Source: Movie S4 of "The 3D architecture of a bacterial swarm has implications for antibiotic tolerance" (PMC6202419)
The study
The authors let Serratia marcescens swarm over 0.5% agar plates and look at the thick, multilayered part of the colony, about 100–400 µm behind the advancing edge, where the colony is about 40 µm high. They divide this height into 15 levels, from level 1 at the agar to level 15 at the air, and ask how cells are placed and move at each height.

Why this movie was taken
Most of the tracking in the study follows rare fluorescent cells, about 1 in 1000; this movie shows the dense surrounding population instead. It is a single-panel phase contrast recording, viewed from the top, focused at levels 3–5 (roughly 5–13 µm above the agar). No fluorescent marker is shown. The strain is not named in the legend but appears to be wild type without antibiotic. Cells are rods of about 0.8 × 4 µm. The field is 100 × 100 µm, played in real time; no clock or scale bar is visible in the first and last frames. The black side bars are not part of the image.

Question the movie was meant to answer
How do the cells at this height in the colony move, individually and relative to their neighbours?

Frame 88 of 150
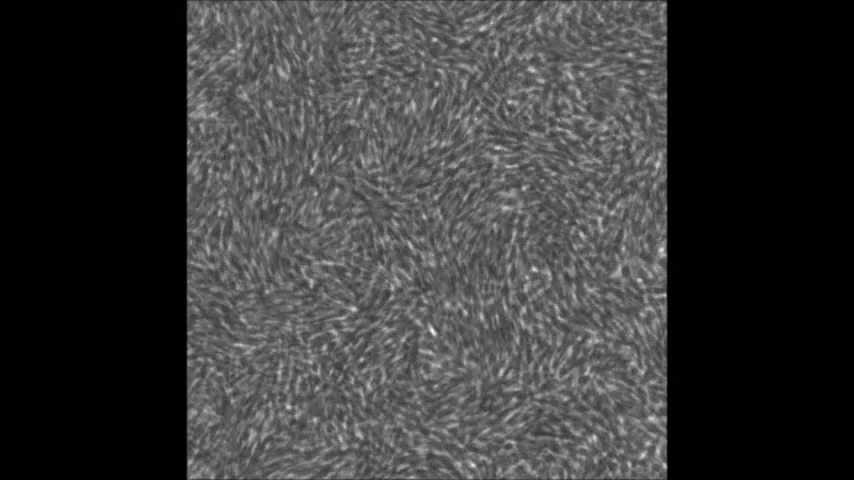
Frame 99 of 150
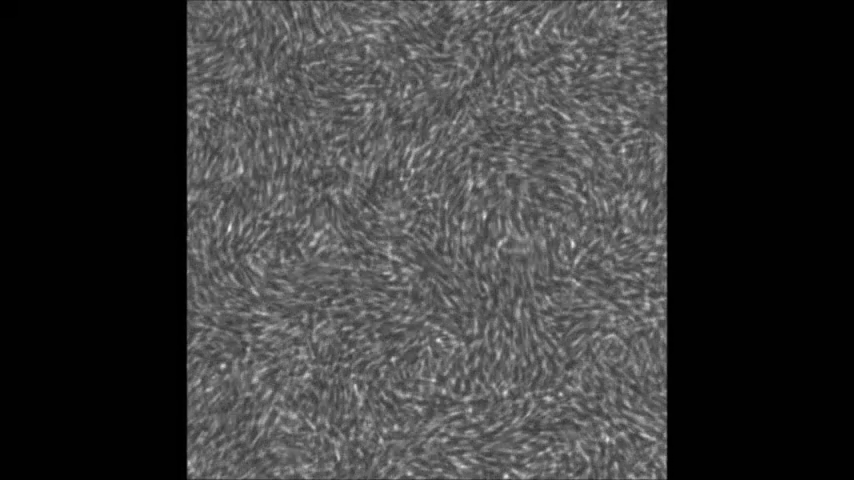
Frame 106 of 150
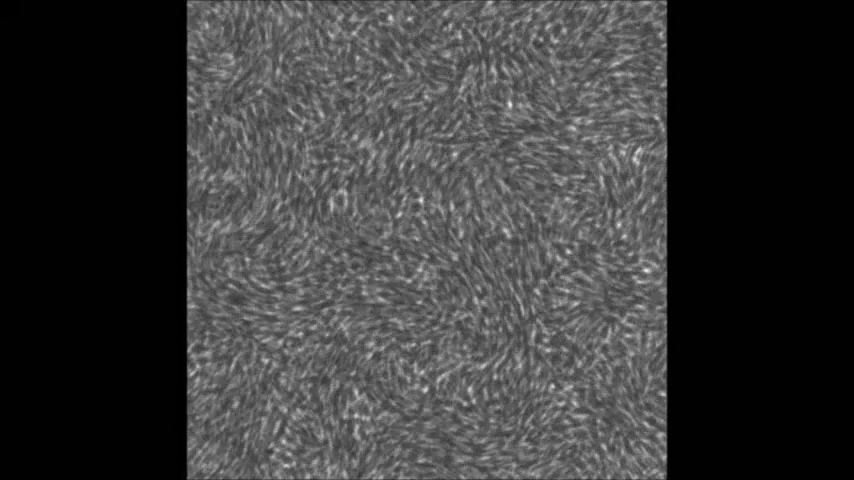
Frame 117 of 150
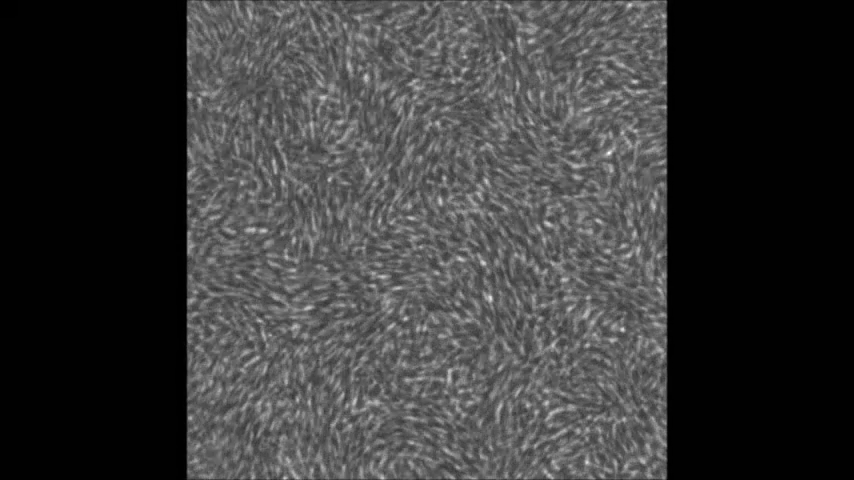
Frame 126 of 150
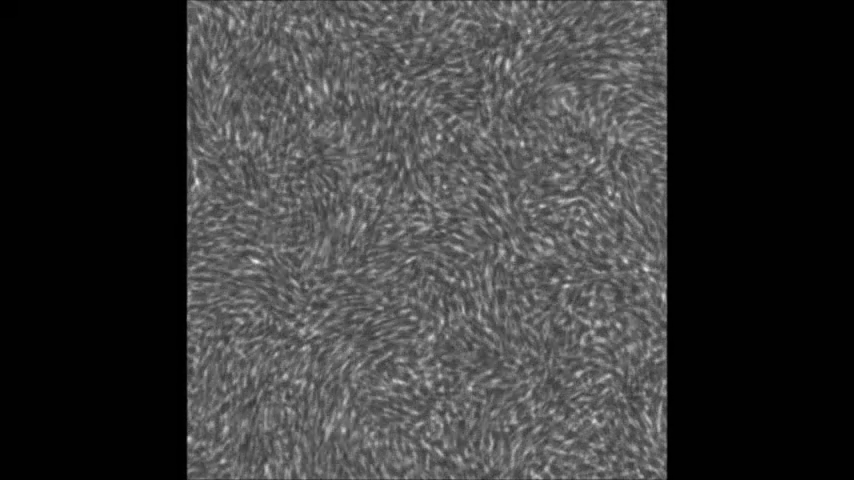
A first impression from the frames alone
Recurring aster-like patches, with rods pointing to a common centre but no measurable inflow or outflow. Frames: a fan spreads until, near frame 106, rods radiate around a centre across about 20 micrometres, then the pattern is lost by about 111. The notes find almost no net convergence there. Established: in planar nematic order a full radial point is usually expected to split into half-strength defects. Inference: it may survive briefly because rods tilt out of plane at the core, or because it sits in a slow zone between flows. Absence of radial flow argues against strong vertical escape but does not exclude tilt.

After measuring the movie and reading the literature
Star patterns are ordinary swarm orientation defects
The brief star-like arrangements of rods in this swarm are real, but 126 of 136 of them do not enclose a full-strength defect, and they are about as common, and of the same make-up, in scrambled patterns with the same statistics.

First, what could not be tested: this is a top view at one focus, so tilt or vertical motion at the core cannot be seen. A tilted core is unproven, not excluded.

The star-like patches are there. A blind search placed frames 18, 105, 148 and 121 at the top, matching the reader's list. The main patch grows from a fan, peaks in one unique frame (105) and fades over about five. A third of the frames in the file are copies.

They fail the topological test the reader set. Of 136 radial peaks, 10 enclose a full +1 charge, 54 enclose +1/2, 61 none and 11 -1/2. Fields scrambled to keep the same power spectrum give 9 of 128 and 3 of 122 with +1. Of the four strongest, frame 18 encloses +1 as two half-strength points about 9 µm apart, 105 and 121 are +1/2 fans, and 148 has no net charge.

They are also about as common as chance: 1.36 per frame against 1.22-1.55 in ten scrambled runs, and a best score of 0.59 against 0.54-0.64. One count leans the other way: five frames reach 0.55, against none to four. So does another: at frame 105 a minority of circles enclose +1 when smoothing is light.

Net flow is small on average, but that is ordinary. Mean divergence over 135 peaks is +0.004 per unique frame, with a spread of 0.023 at random places; the tracker recovers a planted 0.03 and 0.06. Single events do show flow: inward into frame 105 (3rd percentile), inward at 121, outward at 18. The sign is not consistent and does not persist. Some patches sit in slow places, others do not.

The thin edge in Movie S1 gives the same mixture, 4 of 60 with +1, so a deep colony is not needed. Movie S2 has no texture to test.

The source paper uses this movie only to illustrate vigorous motion; none of its four figures plots orientation, and its supplement text does not mention defects. Half-strength defects in multilayer swarms are already published, in Bacillus, with earlier work cited for thin Serratia swarms.

A possible scarcity of ring-like patches in this movie lost its support from S1, where a scrambled field shows nearly the same imbalance.

I conclude, as inference, that these patches are ordinary half-strength texture caught at favourable moments (about 87%). The claim covers the peaks counted in S4 and S1; no mechanism was tested.

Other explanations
(1) True +1 aster held briefly by tilt out of plane: about 0.04. For: some +1 circles at f105; z-speeds at levels 3-5 are high, about 34-38 µm/s. Against: winding counts equal scrambled; same mix at the thin edge. Tilt itself cannot be tested.
(2) Aster in a slow zone between flows: about 0.03. For: f105 and f118 are slow at the centre. Against: mean local speed 2.28 against 2.37 px/unique frame at random places; f148 and f45 are not slow.
(3) Vertical inflow or outflow at the core: about 0.03. For: f105 (3rd) and f121 (6th percentile) inward for one step. Against: sign reverses or vanishes the next step, f18 is outward, and the mean over 135 is +0.004.
(4) Imaging or compression artefact: about 0.03. Copied frames exist; the pattern spans several unique frames.

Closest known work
PMC11135144 (opened), 'Topological defects in multi-layered swarming bacteria'. Same: multilayer swarm, director field from images, half-integer defects at steady density, defect lifetimes of order 1 s, director correlation time 0.25 s, small divergence at defects, defects aligned between two layers. It cites Li et al. for +1/2 and -1/2 defects in 2-3-layer S. marcescens swarms; I did not find that paper. Differs: B. subtilis, about 7 µm thick rather than about 40 µm. Left as new: only a count of star-like patches against scrambled fields in a 40 µm S. marcescens swarm, which is a null result.
Not opened, abstracts only: PMC6180060 (half defects in growing E. coli); PMC11754464 (Myxococcus defects and layers).

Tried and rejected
Full +1 aster: 126 of 136 peaks do not enclose +1, and scrambled fields give as many that do. Excess of asters over chance: rate inside the scrambled range; the slight excess of frames >=0.55 is kept as a contrary result. Slow zone and vertical flow: no consistent effect. Need for a deep colony: same mix in S1. Splay-over-bend preference: S1 support withdrawn after its own scrambled run. Zero single plaquettes with |winding|>=1 is expected in any generic field and was not used.

